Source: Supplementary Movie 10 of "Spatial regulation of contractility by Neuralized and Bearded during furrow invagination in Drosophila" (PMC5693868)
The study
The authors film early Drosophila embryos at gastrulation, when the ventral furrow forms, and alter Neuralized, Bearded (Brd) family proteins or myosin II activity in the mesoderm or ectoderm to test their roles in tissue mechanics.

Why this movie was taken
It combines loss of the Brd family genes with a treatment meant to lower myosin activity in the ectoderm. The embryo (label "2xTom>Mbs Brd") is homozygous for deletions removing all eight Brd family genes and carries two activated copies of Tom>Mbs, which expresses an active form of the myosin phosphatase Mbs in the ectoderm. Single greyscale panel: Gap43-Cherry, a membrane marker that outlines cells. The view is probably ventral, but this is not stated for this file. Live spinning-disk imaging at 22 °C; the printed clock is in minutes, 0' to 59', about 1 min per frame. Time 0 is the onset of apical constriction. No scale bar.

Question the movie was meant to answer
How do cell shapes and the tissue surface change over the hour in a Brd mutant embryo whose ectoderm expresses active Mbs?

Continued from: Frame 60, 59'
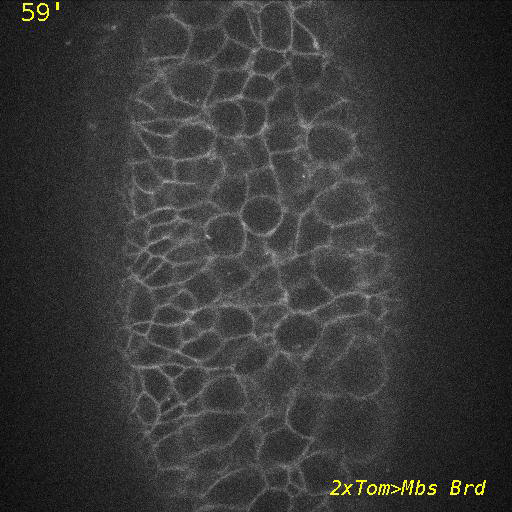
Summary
In Drosophila gastrulation, mesodermal myosin II constricts apices and folds tissue inward while the ectoderm must yield. Neuralized promotes constriction and Brd proteins restrain it in the ectoderm. In Brd mutants, raised ectodermal contractility makes the mesoderm unfold after it has begun to invaginate (PMC7054018); active Mbs should counter this.

At 0' the epithelium is a flat sheet of broad polygons. Mesodermal apices shrink from about 3', and the constricted band sinks from both ends, forming a continuous trough by 11'. Flanking cells stretch toward the midline, but the furrow stays open until about 19'. The lips touch mid-field at about 21', and the seam spans almost the whole visible length by 30'. Lip cells become compact once sealed, probably as tension falls.

From about 21' the ectoderm also lengthens along the midline by about 3% per minute and narrows across it, slowing after 33' and nearly stopping by 45'. Contacts lying across the axis are lost and side neighbours meet, so cells intercalate. The extension is not undone. From about 47'-50' cells round up and some divide, leaving a mosaic of large and small apices at 59'. No gap reopens.

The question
The movie clearly answers the descriptive question. Broad polygons (0') give way to a constricted band (5'-8') and an open trough with stretched lips (11'-17'). The furrow closes (21'-30'; mid-closure at 23'), leaving a sealed seam between compact, slowly intercalating cells (33', 40'). Later the surface becomes irregular, with rounded, mitotic cells (53'-59').

The mechanical question needs the companion movies. In the Brd-only embryo (Supplementary Movie 5) the constricted mesoderm returns to the surface by 27'-33'; here it does not. The MyoII-GFP channel of this same embryo (Supplementary Movie 11) shows apical myosin in the mesoderm at 4'-6', but flank signal at its starting level until about 26'; in Brd-only ectoderm it climbs steadily from about 18'. This supports Mbs preventing unfolding by keeping the ectoderm compliant. It rests on single embryos, myosin level is not tension, and furrow depth is hidden.

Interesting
1. Closure is delayed but keeps the wild-type order. In wild-type movies the same end sinks first and closes last, yet the lips meet across most of the field by about 13', against 21' or later here. The wide, stalled gap at 11'-19' may reflect residual ectodermal resistance or slower sinking; the cause is a guess. Laser cuts along the lips, with cross-sectional imaging, would test it.

2. Extension starts before ectodermal myosin rises. Lengthening is at full rate from about 21', but flank myosin rises only from about 30', some fifteen minutes later than in wild type, then becomes enriched on junctions across the axis as in wild type. Of 33 tracked contacts lost between 24' and 48', 30 joined neighbours along the axis. Early extension may be driven by convergence toward the furrow or pull from the posterior, and later extension by intercalation. The order is fairly sure, the causes less so. Ablating tissue posterior to the field would test it.

3. Late in the movie, large rounded cells coexist with narrow, apparently squeezed flank cells. Mitotic rounding may compress neighbours, perhaps more in a softened ectoderm. Rounding is fairly sure, compression less so, because focus and tilt affect apparent area. A histone marker, mitotic block (string mutants) and volumetric segmentation would test this.

